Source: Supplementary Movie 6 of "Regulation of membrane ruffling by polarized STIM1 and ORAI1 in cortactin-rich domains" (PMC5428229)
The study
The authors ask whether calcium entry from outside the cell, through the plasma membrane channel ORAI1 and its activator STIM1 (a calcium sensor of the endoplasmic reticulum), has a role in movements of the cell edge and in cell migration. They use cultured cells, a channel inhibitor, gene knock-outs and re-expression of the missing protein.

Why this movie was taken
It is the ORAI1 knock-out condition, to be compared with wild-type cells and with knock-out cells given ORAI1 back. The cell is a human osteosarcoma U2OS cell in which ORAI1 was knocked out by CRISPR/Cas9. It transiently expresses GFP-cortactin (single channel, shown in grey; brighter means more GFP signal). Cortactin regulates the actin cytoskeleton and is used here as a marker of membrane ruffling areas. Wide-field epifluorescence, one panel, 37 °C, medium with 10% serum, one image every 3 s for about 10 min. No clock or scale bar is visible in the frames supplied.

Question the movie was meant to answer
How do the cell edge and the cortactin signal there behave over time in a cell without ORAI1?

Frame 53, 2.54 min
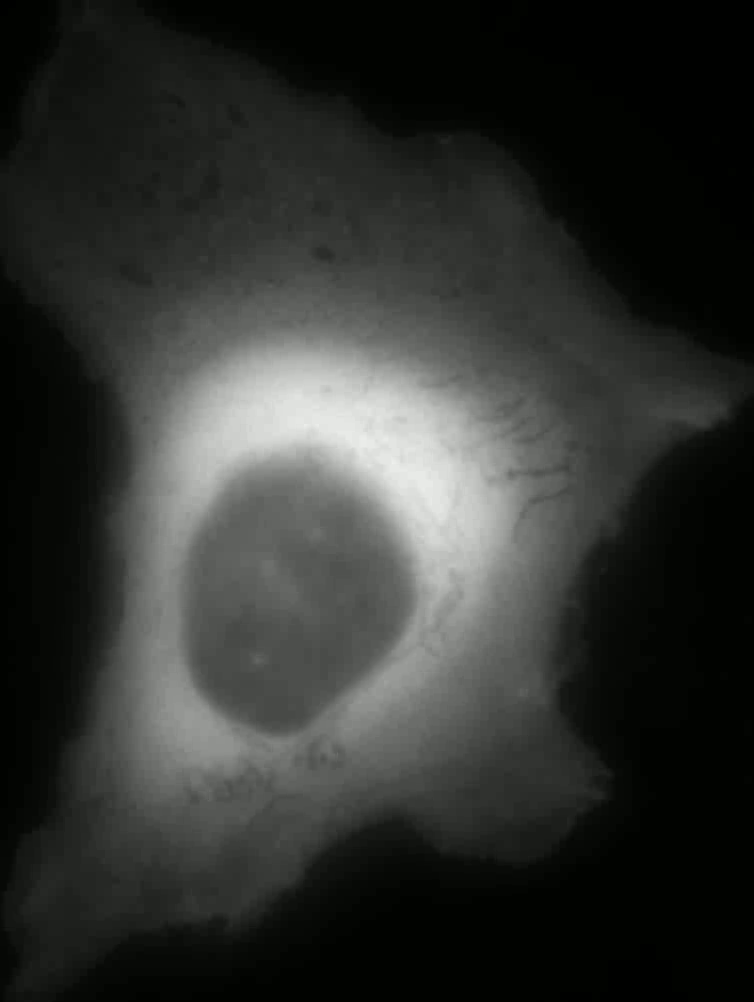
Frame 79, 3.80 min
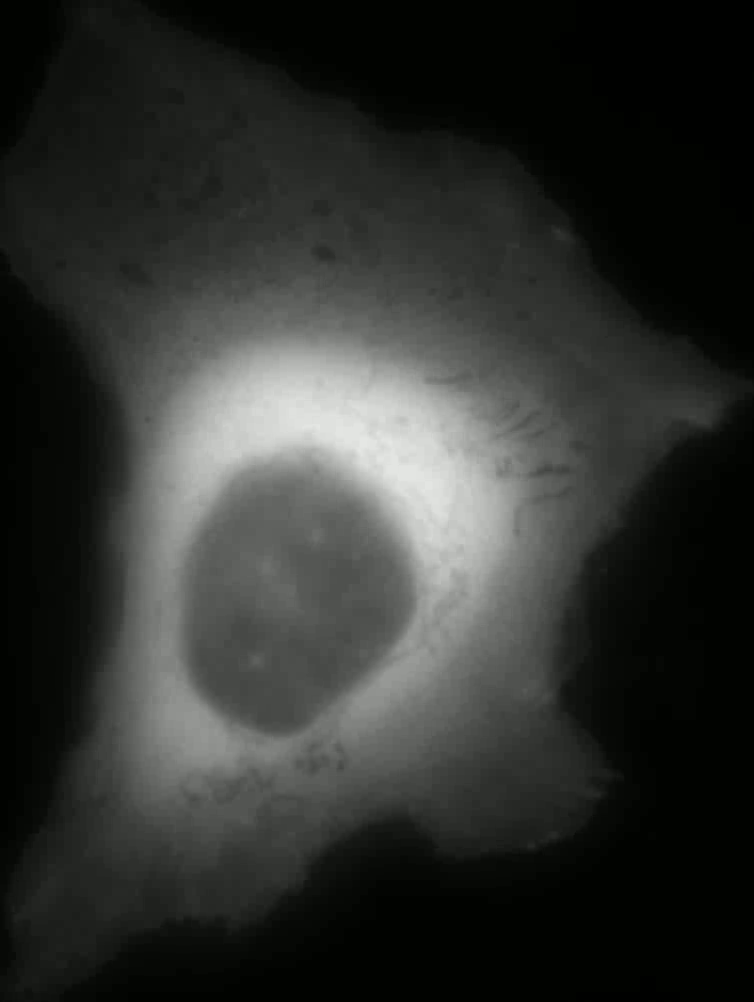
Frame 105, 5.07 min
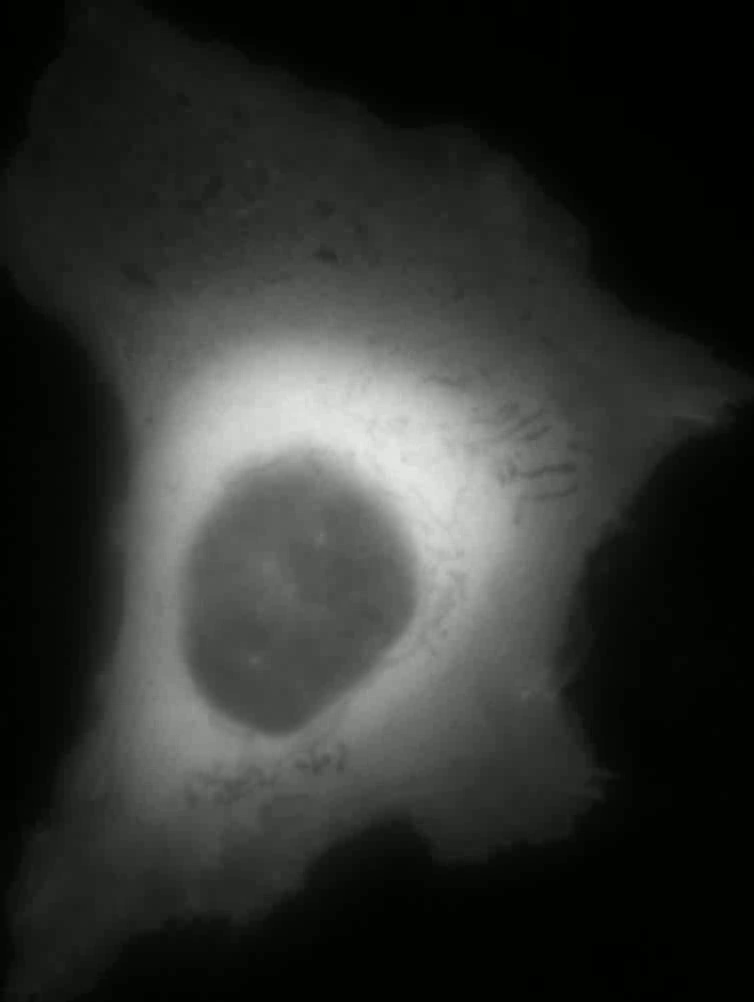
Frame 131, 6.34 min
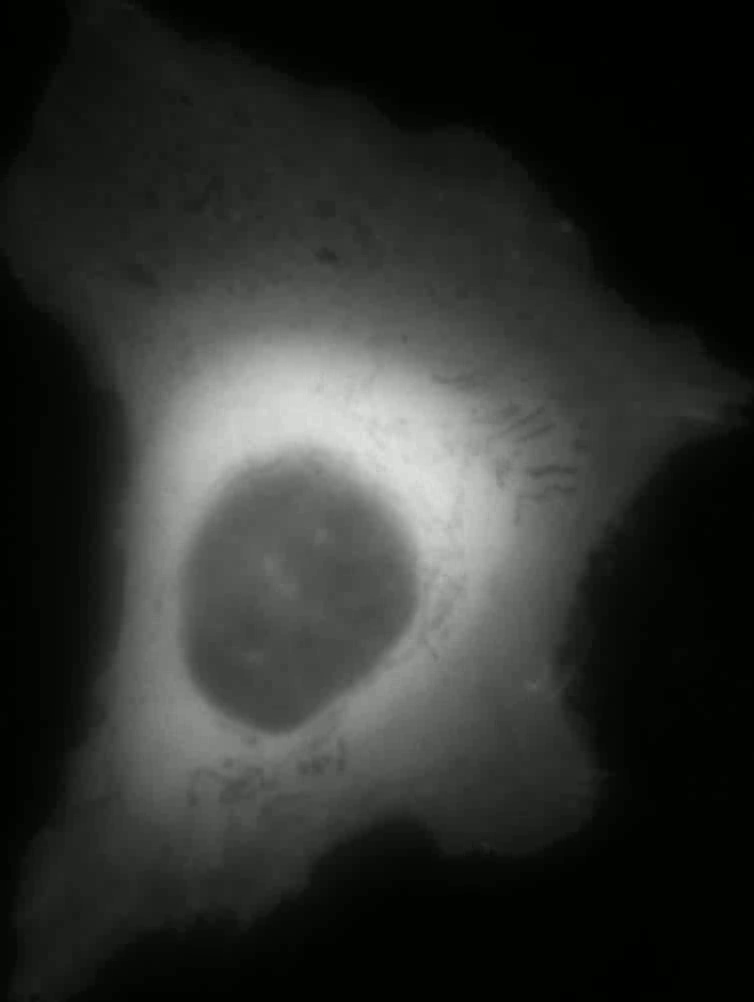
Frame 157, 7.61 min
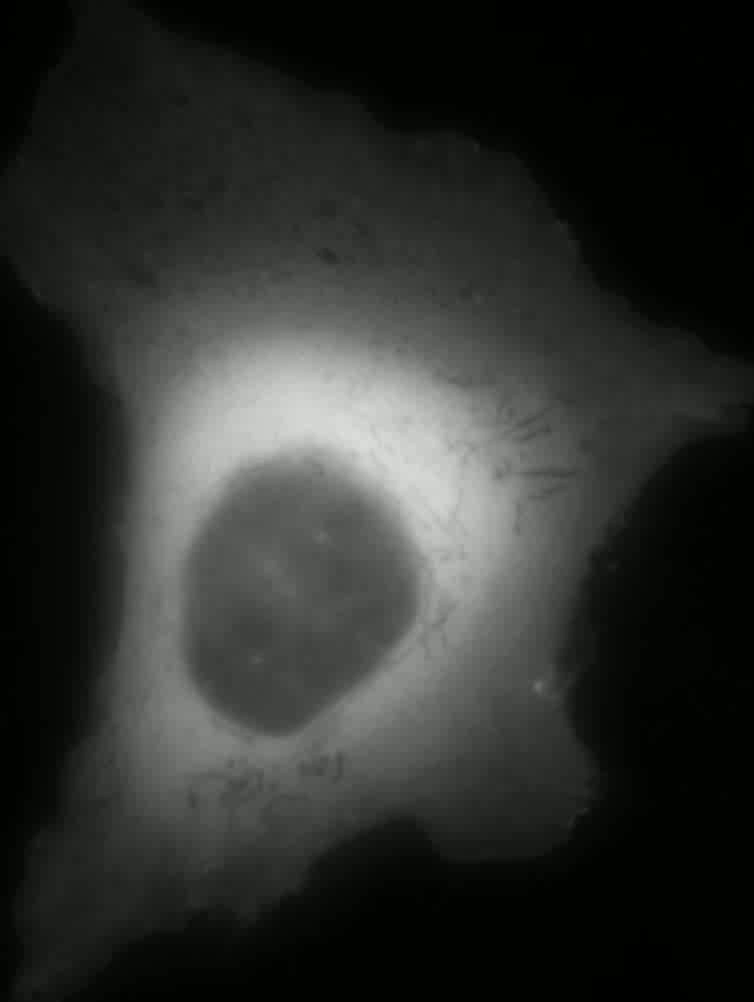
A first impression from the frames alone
Cortactin gathers mainly where the edge withdraws, while advances lack a bright rim. Seen: on the lamella flank, a patch follows the notch (about 2.2-3.8 min), specks and a beaded line accompany a slow inward creep (6.1-7.2 min), and a hooked line forms as the second bulge collapses (9.2-10 min). Bulges at about 4.6 and 8.4 min carry no bright rim. The lobe's lower rim mostly behaves the same way. Known: cortactin binds Arp2/3-branched actin and is usually linked to protruding lamellipodia and ruffles. Inference: without ORAI1, weakly attached edges may lift and fold back, so cortactin would report failed protrusion rather than advance. Simple thickening of a withdrawing edge could also brighten it.

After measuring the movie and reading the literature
Cortactin brightens at withdrawing edges, also with ORAI1
In one cell lacking the calcium channel ORAI1, bright cortactin spots and lines appeared mostly, but not always, where the cell edge was pulling back; one normal cell and one cell given ORAI1 back showed the same bias, so it looks like ordinary ruffling.

A cell's thin edge advances, stalls and is drawn back, often folding into a ruffle. The first reader saw bright GFP-cortactin on withdrawing edges of a cell without ORAI1, and suggested that losing ORAI1 lets edges detach and fold.

Two needed tests cannot be run: no volume marker separates cortactin gain from thickness, and no side view or TIRF shows lifting. The mechanism is therefore untested.

The pattern itself is partly confirmed, in one cell. The named patch, beads and hooked line are there, as are the rimless bulges, and kymographs show bright bands drifting inward. Of 10 bright events with data before onset, 7 ended further in and 1 further out; time-shifted data give 32% in. A lower threshold agrees (12 of 18); a higher one leaves 4 events and is not significant. Bright rim occupied 2.9% of retracting, 0.8% of still and 0.6% of advancing edge. Against it, the first flank patch stayed bright while the edge came back out by 5.4 px, so only 2 of 3 flank events fit. Velocity correlation is near zero and typical rim brightness does not depend on direction. The bias belongs to the bright events, not to the edge in general.

It is not seen to be specific to ORAI1 loss. One wild-type cell (10.1% retracting, 1.7% advancing), one ORAI1-rescue cell (18.9, 4.7) and one STIM1-rescue cell (4.4, 1.9) share the bias; a STIM1 knock-out does not clearly (1.3, 1.0; both its events moved outward). Counted by events, only the wild type passes, and not at every threshold. Crops of wild type and rescue show dim advancing sheets turning into bright folded lines. What separates the knock-out is how little its edge moves, which is the paper's own point.

Ordinary ruffling explains this best. Thickening may be enough: the box signal hardly changed while the line rose about fourfold, and ORAI1-GFP and cortactin vary together in Fig. 7a. Neither rules out recruitment.

The paper plots this cell's trace and kymograph and treats cortactin dynamics as protrusion; in what I read it does not give the phase. The nearest known result is Rap2 and active RhoA on retracting but not extending ruffles. Cortactin can also line advancing U2OS lamellipodia. What remains is a small caution: a cortactin trace over time does not by itself show advance.

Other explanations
1. Passive thickening or pile-up without specific cortactin gain (about 50%; a mechanism within the best explanation). For: box sum changes little while local excess rises, frames 186-198, 156.7 to 162.3 and 6.7 to 25.1; ORAI1-GFP and mCherry-cortactin rise and fall together in Fig. 7a. Against: the line is only a few percent of the box, so the test cannot exclude recruitment. Untested.
2. Cortactin recruitment on stall or withdrawal (about 25%; can coexist). Untested.
3. Brightness marks a notch or stalled edge rather than withdrawal itself (about 15%). For: patch 61-81 persists during re-advance, much bright time is at stalled edge, velocity correlation is near zero. Against: still samples are far less often bright than retracting ones.
4. ORAI1-loss-specific failed adhesion (about 5%). Against: same bias in 1 wild-type and 1 rescue cell.
5. Artefact of edge threshold, drift, compression or focus (about 5%). Against: a brighter rim pushes a threshold edge outward, opposite to the finding; events are visible by eye and local.

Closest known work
Nearest opened: PMC12752515. GFP-Rap2a is absent from extending lamellipodia and builds up on retracting ruffles; the RhoA sensor is also enriched there. Same phase pattern; differs in protein and cell (MDA-MB-231), with cortactin only in fixed cells. Left as new: the same bias for live GFP-cortactin in U2OS, seen with and without ORAI1, in few cells.
PMC7171199 (opened): same group, ORAI1-KO U2OS cells have shorter protrusion distance and lower lamellipodial persistence; no cortactin phase in the passages read.
PMC3978067 (opened): RFP-cortactin peaks at the edge of protruding U2OS lamellipodia, so dim advance is not universal.
PMC8042924 (opened): collapsing Rac1 ruffles become bright compact folds.
PMC2973953 (abstract only): phosphorylated cortactin and lamellipodial persistence.
From memory, not found by search: Borm et al. 2005, ruffles as a sign of inefficient lamellipodial adhesion; a lead only.

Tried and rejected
Movie 8 as membrane or volume control: colours match the hue-coded ratio panel of Fig. 7a, not raw channels, and only 18 positions passed; nominally red showed no retraction gain (0.67 against 0.74), within null.
Fixed rim cut of 1.3, not normalised by position: retracting beat protruding in all 5 movies, but in wild type still edge was brightest (4.3% against 2.0% retracting), because of a static bright stretch; hence the per-position normalisation.
Velocity cross-correlation: near zero here; wild type and ORAI1 rescue negative near lag zero (-0.29, -0.23 active quartile), but STIM1 rescue positive (up to 0.19) at lag +9 frames and STIM1-KO weakly positive.
Box mass balance: cannot separate folding from recruitment.

